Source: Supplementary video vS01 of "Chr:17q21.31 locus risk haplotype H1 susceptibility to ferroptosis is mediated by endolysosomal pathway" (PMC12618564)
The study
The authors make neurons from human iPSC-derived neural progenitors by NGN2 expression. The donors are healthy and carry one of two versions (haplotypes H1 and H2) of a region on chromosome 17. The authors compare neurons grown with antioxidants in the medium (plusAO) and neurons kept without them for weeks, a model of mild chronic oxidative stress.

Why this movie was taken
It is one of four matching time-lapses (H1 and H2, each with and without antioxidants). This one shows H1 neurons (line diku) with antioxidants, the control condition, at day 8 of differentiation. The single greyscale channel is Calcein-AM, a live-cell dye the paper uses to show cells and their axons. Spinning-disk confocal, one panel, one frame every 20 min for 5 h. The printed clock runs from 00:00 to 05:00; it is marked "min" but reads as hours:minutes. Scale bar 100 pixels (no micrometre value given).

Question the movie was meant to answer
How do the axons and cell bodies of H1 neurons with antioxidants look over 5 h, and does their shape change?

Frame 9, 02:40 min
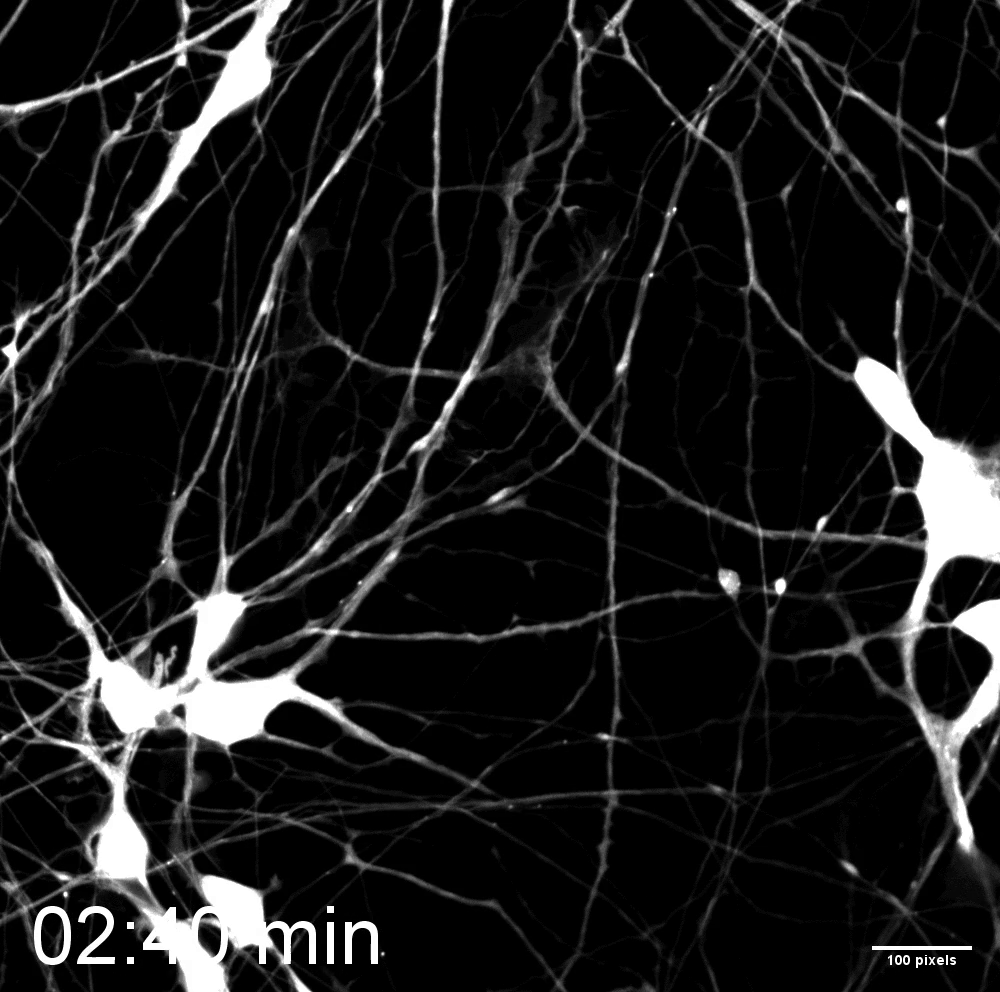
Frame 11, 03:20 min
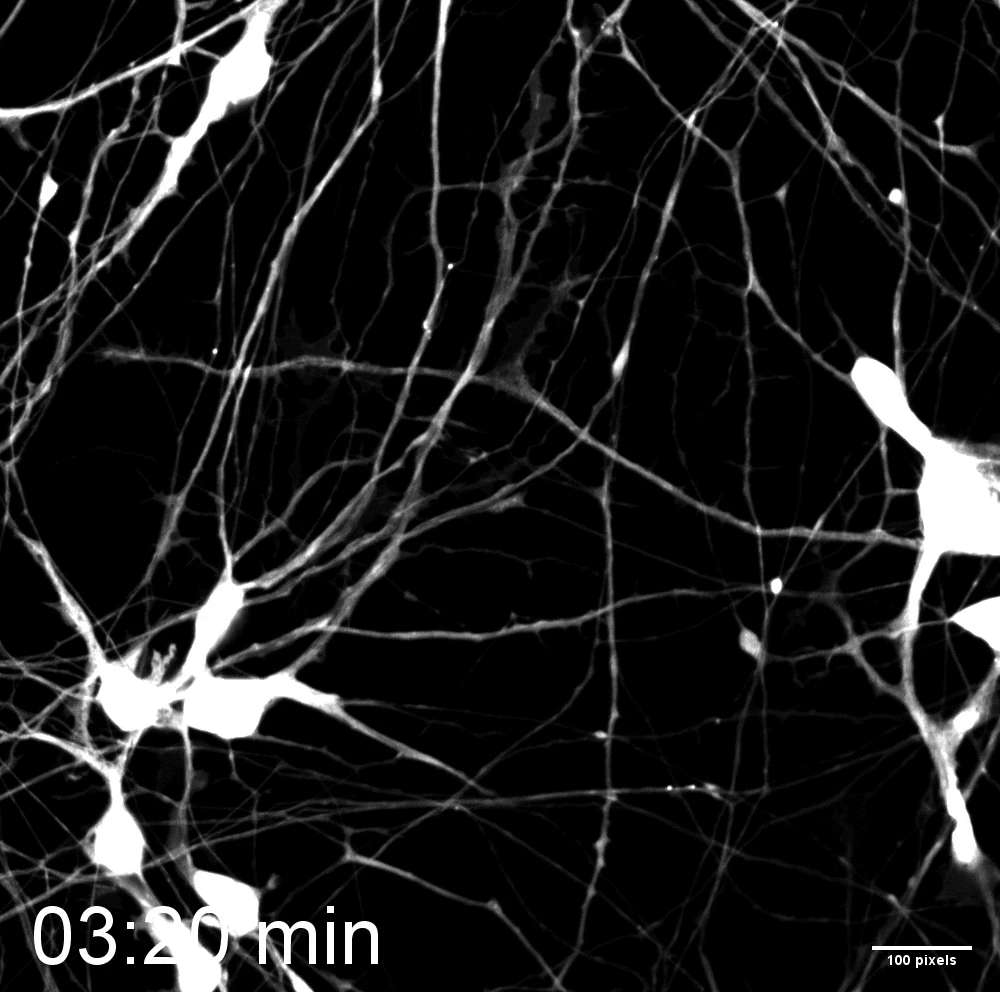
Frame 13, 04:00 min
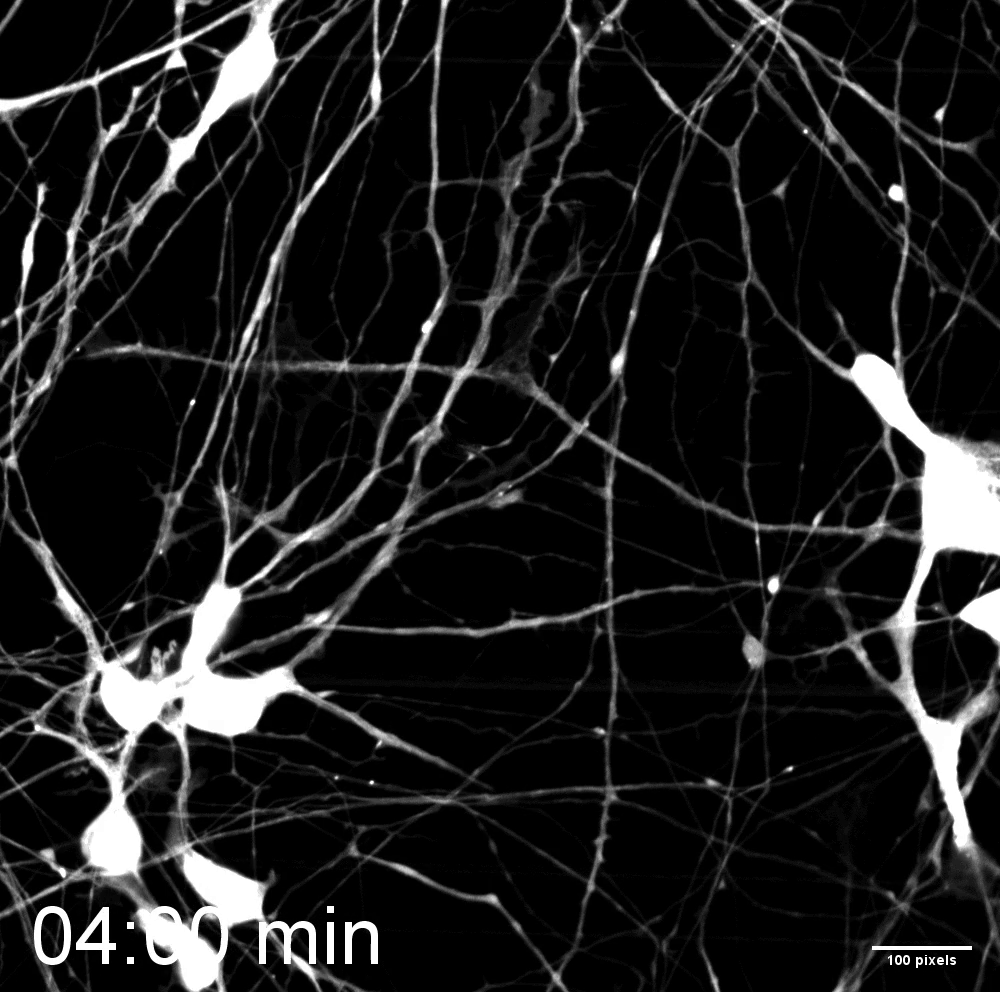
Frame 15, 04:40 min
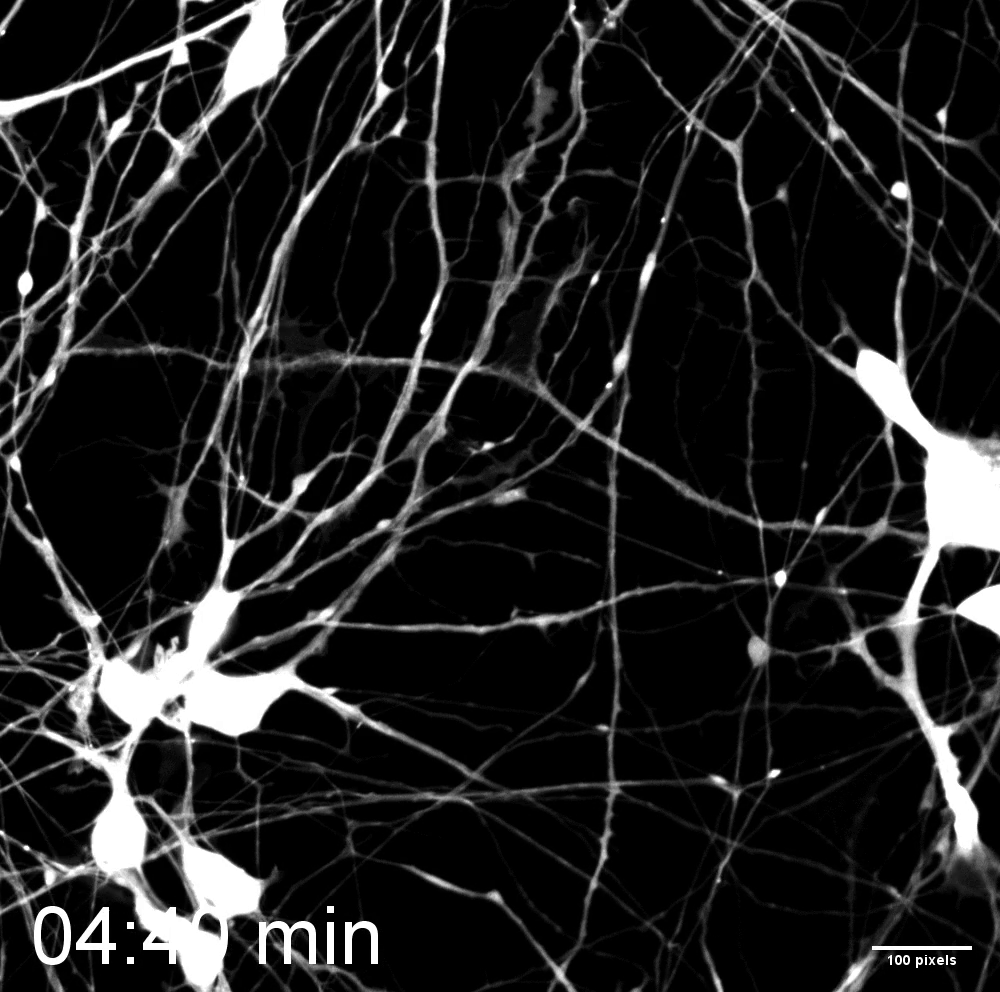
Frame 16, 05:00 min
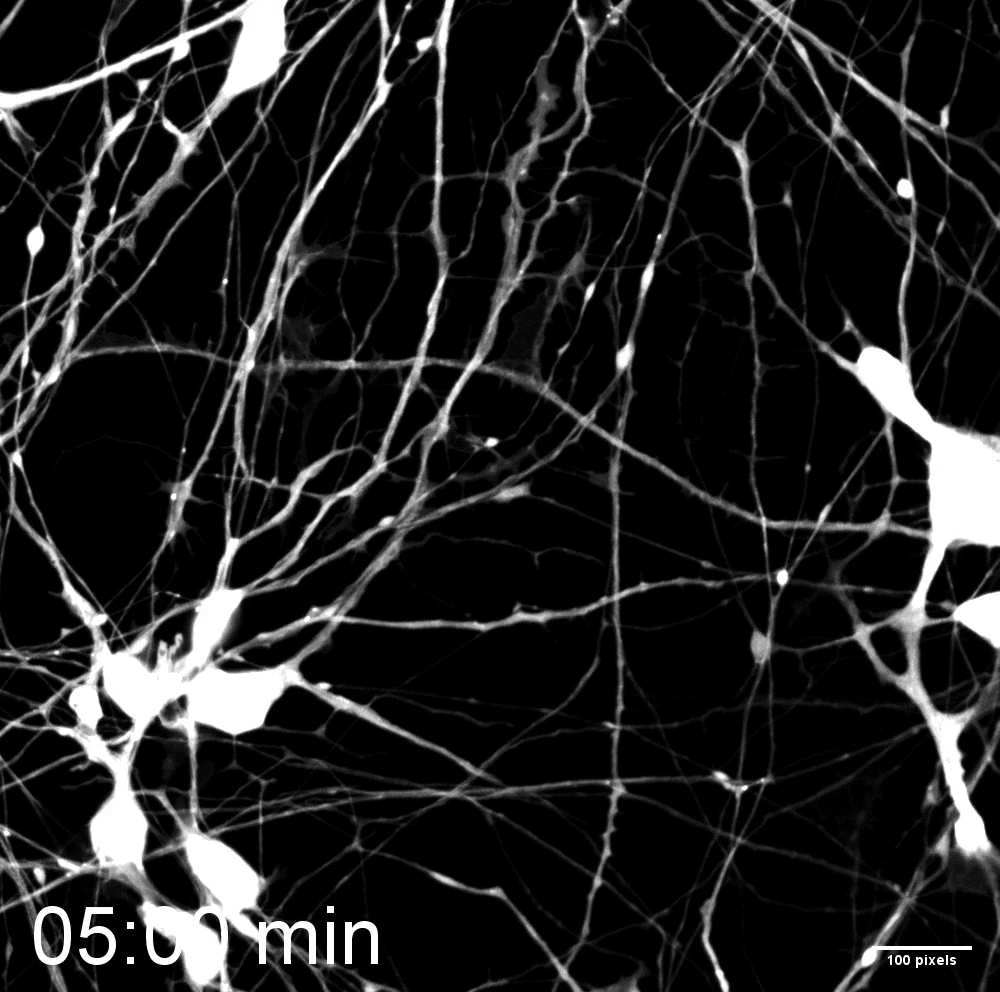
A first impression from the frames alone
A cell body moves toward the lower cluster while its broad, dim link tightens into a thin, straight process. Seen: until about 02:40 this soma keeps a blunt, angular outline cut by the field edge. From 03:00, and most clearly from 04:00 to 05:00, its leading corner advances toward the cluster by very roughly one soma width, by eye. It ends as a smooth tapered oval. The dim, broad band above it narrows and brightens from about 03:40 into a straight process joined to the cluster. My summary said the other somata stayed largely in place; this one is an exception I missed. Inference: a tensioned process could pull the soma, or the soma could translocate into it as migrating neurons do, helping to build the somatic clusters. Established: neurites can generate tension, and young neurons can move their somata along a leading process. Alternatives are cytoplasm filling the near side of a stationary cell, or a focus change.

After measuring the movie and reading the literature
A young neuron's body slides toward a cluster
In a healthy control culture, one human neuron shifted its cell body by about half a body width toward a neighbouring group over about two hours, beside a thin process that was already there, much as immature neurons in culture are known to do.

What cannot be tested comes first: there is no nuclear dye, the soma is saturated, the clock covers part of it, and no force was measured. This is one cell in one movie, with no clear repeat in four others. The claim kept is therefore narrow: this cell's body outline moved.

It did. The field drifts 14 pixels upward, the same direction as the claimed motion, so the raw advance is exaggerated. With drift removed, the front of the soma sits still until about 03:40 and then advances 29-39 pixels on three rays; none of 44 rays on seven other bright soma regions matches this, the largest gain being 16. The decisive test is the rear. At fixed positions the clock never covers, the rear edge withdraws by about 25 pixels, starting at 03:00, before the front moves. Unobscured crops show the rear rising and the trailing process thinning. Swelling of the near side, or brightening, would not pull the rear in. The visible outline's centre moves about 25 pixels, half a soma width.

Some measurements pull the other way. The right shoulder barely moves and the visible outline lengthens and grows, so rotation and spreading contribute, and a stationary nucleus cannot be excluded. The hull's rear jumps back in the last frame, where the crop shows a separate neurite. The left neighbour also reshapes by 9-16 pixels.

The second half of the first account fails. The link does not narrow: a thin line is there within 40 minutes and later becomes slightly wider and brighter, partly through general brightening. The broad, dim part is a patch that the soma overruns. The line is most bowed while the soma advances, which does not suit a tightening cable.

The sequence, with the rear first and then the body entering the patch, resembles saltatory migration, in which a dilation precedes the body and contraction acts from the rear. For this cell that is inference.

In the sister control vS03, a soma at the field edge parts from and rejoins a cluster, only a partial parallel. I found no mention of soma movement in the source paper; Fig. 1E prints only the first frame. Clustering along linked neurites is known in rat hippocampal cultures, and soma migration in human iPSC-derived dopaminergic neurons. What remains new is a single example in a day-8 NGN2 neuron, of modest interest.

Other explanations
1. Pivoting, elongation or spreading of a cell whose nucleus stays put, 0.17. For: right shoulder nearly fixed, major axis 81 to 101 px, hull area larger. Against: rear withdraws about 25 px at fixed clock-free columns, so filling of the near side alone fails. Needs a nuclear dye, so not excluded.
2. Focus, gain or drift as the whole account, 0.03. For: 14 px upward drift, brightening in frames 14-16. Against: brightening would push the rear outward, but it withdraws; same shift at two thresholds; 0 of 44 control rays match.
3. Push by the adjacent bottom cell or release of the trailing process, 0.05. For: the tail thins and the neighbour reshapes. Contact partly hidden by text.
Mechanism within the main explanation: pulling by a tightening process, 0.12. For: straight at frame 16; neurites can generate tension (established). Against: thin and straight early, most bowed during the advance, and the rear moves first. No force measured.

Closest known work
PMC3222678 (opened), nearest: rat hippocampal somata aggregate along fasciculating neurites, proposed to be under tension. Same: soma moves to a cluster along a linking neurite. Differs: rat, patterned islands, many cells.
PMC7118143 (opened): human iPSC-derived dopaminergic neurons migrate along their cell-body axis. Differs: cells leaving neurospheres, nuclear GFP.
PMC5532600 (opened): review of dilation, nuclear elongation, then movement in migrating neurons. Differs: cortical tissue, nucleus observed.
PMC11790904 (opened): leading-process tension triggers contraction at the rear and translocation. Differs: olfactory interneurons, direct tests.
PMC7490296, PMC5331215: seen only in search results, not opened.
LEFT AS NEW: only one example in a day-8 NGN2-induced human neuron; no new behaviour.

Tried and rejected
Raw outline without drift correction: overstates the advance by about 14 px in y. Fixed-row link widths: confounded by crossing neurites, replaced by ridge tracking. Five zero-return control rays: discarded; the seven that remained (-3 to +9 px, frame 8 to 16) were too few and hid earlier changes of up to about 20 px in the left soma, so replaced by 44 rays. First rear measure: averaged columns that drifted with the stage; replaced by fixed clock-free columns. Shoulder spur as a marker: segmentation unstable. vS03 gap profile: noisy, kept only as partial. Hull area: not used as proof of swelling or against it, since the clock hides a changing share.

